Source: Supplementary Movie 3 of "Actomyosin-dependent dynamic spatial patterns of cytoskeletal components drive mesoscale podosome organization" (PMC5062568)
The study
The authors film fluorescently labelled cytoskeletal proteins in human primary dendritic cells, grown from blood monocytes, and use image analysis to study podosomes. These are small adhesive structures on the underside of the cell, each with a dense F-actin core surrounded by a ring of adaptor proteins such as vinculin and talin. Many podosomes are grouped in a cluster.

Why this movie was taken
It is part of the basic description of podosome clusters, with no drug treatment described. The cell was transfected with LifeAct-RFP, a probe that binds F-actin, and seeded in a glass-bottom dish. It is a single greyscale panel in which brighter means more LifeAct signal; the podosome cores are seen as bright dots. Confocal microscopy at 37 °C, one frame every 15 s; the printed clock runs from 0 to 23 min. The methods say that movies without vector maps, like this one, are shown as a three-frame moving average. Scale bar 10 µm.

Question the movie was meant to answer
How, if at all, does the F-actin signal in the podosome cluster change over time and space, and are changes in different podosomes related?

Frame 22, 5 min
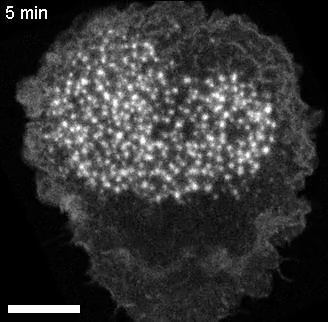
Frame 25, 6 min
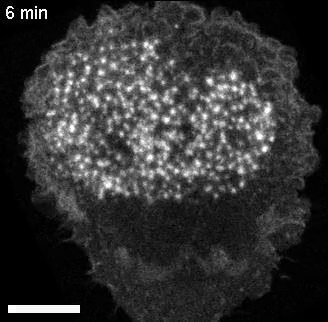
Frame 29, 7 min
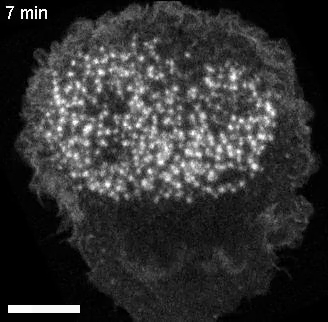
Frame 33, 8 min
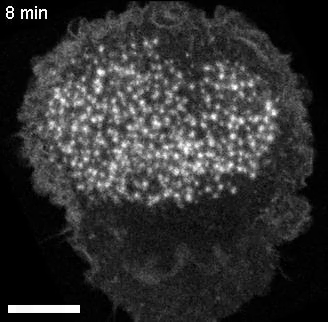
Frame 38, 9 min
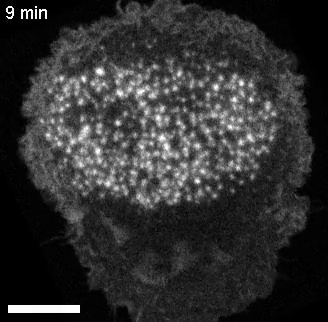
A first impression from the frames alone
High core actin travels through the cluster with an almost core-free low phase behind it, which then refills. Seen: two gaps of 2-4 µm open in the flank side by frame 28, while cores and haze on their inner side are bright. The bright group moves toward the far flank and the gaps refill with distinct cores by about frame 33. Similar relays follow near frames 43-52 and 57-63. Landmark cores do not slide. A rise, a nearly empty phase and a refill, displaced through space, is what an excitable medium with a recovery period would give. That is more specific than the known correlated flicker of neighbouring podosomes. Tension relayed through inter-core filaments, or local competition for actin monomer, could also produce it.

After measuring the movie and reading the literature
Podosome gaps open and refill amid actin waves
In one filmed dendritic cell, patches of the podosome cluster a few micrometres wide briefly lost almost all their actin dots and refilled within one to two minutes, but only 2 of 17 such gaps opened where the actin had recently been bright, so a travelling wave with a recovery period behind it is not established.

The decisive tests of a recovery period, stimulation during the low phase or imaging of actin nucleators, cannot be run on this movie, and no opened movie allows a repeat. What follows rests on one cell.

The first reader saw two holes open in the left side of the podosome cluster around frame 28, and proposed that they were the recovery phase behind a travelling pulse of actin.

Both holes are real. One grew from 1.6 to 12.8 µm² between frames 24 and 26 and was gone by frame 31; the other peaked at 9.8 µm² at frame 28 and refilled over the next few frames. In the second, core signal fell from 236 to 67 and recovered to 230, and the haze between cores fell to the level outside the cluster. Core density inside fell about sixfold while staying steady elsewhere. Bleaching, drift and repeated frames do not explain this. Without a membrane label, a local lift of the membrane remains possible.

A bright group shifted some 7 µm toward the lower middle, partly by new patches starting ahead of it. Local correlation improves with displacement more than in matched random fields, so there is some true spread.

The link between the two is weak. In favour, both holes opened where actin had been bright within the previous 3 min, and the second site went through bright, empty and bright again before emptying once more. Against it, only these 2 of 17 holes had such a history, deep minima in general are not preceded by a pulse, the holes stayed near their sites as the bright group left, and areas flanking the group's starting place did not empty. Statistics across the movie lean slightly toward bright before low, well below a planted pulse sequence, and slow trends contribute.

Actin also falls faster than it rises throughout this cluster and hardly outside it. That is opposite to a typical excitable pulse, small for single cores, and untested in other cells.

The best account is the known one: irregular, coupled growth and collapse of neighbouring podosomes, whose deepest troughs look like holes. Its cause is not shown here. The paper captions this movie as showing actin waves, shows cores vanishing and appearing in Fig. 1e, and draws a moving group of tall cores with short ones behind in Fig. 9. A later paper explains such waves by shrinking podosomes feeding actin monomer to neighbours, without a recovery period. Neither, in what I read, describes core-free holes. That is a descriptive detail, not a new mechanism.

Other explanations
1. Excitable medium with refractory phase (about 15%). Tests it needs: response to stimulation during the low phase, or nucleator imaging ahead of the front; neither can be run here. For: Gap B's bright-empty-refill cycle, the weak bright-first bias, time-irreversible dynamics, weak displacement. Against: 15 of 17 gaps lack a preceding bright phase, there is no pulse before minima, and the asymmetry is slow rise/fast fall, opposite to a usual pulse.
2. Local focus change or membrane lift (about 10%). Needs a membrane label or z-stack; none exists. For: haze in the gaps falls to outside-cluster level along with the cores. Against: core density elsewhere is steady. A lift of 2-4 µm cannot be excluded.
3. Others, including display, bleaching, drift or averaging artefact (about 5%): drift, bleaching and repeated frames checked.
Within the best explanation, not exclusive: monomer exchange or tension between cores. For: the bright patch lies beside Gap A as it opens and a published model predicts such hand-over. Untested here. Chance alignment in correlated texture may also give the look of a relay: surrogates reproduce the shape of minima closely but not displacement strength or fall/rise asymmetry.

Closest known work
PMC5062568 (source, opened in large part): same movie; reports travelling actin waves and spatial coordination. Does not measure gaps or their order relative to bright groups in the parts read.
PMC10202956 (nearest other paper, opened, key passages read): model and DC LifeAct data; random waves about 3 µm wide lasting about 5 min, single-podosome periods 5-8 min; a tall podosome depolymerises, releases G-actin and the neighbour grows, leaving low behind high. Differs: oscillator plus diffusion, no refractory period, no core-free gaps in the passages read.
What is left as new: only the description of nearly core-free holes and the fall/rise asymmetry, each in one cell.
Proag 2015 (ACS Nano; not opened, known as cited): first-neighbour synchrony.
PMC7140849 (abstract opening only): theory of curvature-driven basal actin waves and podosomes.
PMC5979552 (abstract opening only): osteoclast podosome organisation.

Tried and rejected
Excitable reading tested by event-triggered averages and bright-to-gap lags, with random surrogates and a planted sequence: only a weak bias. The neighbourhood version (within 1.7 µm) gives 0.97 and 1.17 versus surrogate 0.93 and 1.10 at lags 4 and 6, rising to z 3-4.7 at lags 8-16, with z up to 2.9 in reverse, so slow trends are involved. The first mask caught the scale bar and was replaced. The pre-gap maximum compared with single-pixel maxima was dropped as unequal averaging; only the count above 1.3 is kept, and it is conservative. Other-movie skewness (lag 1: control -0.04, blebbistatin -0.01, two LifeAct movies -0.17 and -0.25, vinculin +0.23) is not used: averaging and uncorrected trends confound it. Gap-core position memory (0.17-0.33 versus 0.11-0.14 by chance, n=6-7) is too small to use. The drift control was weak at lag 3, so no speed is quoted.

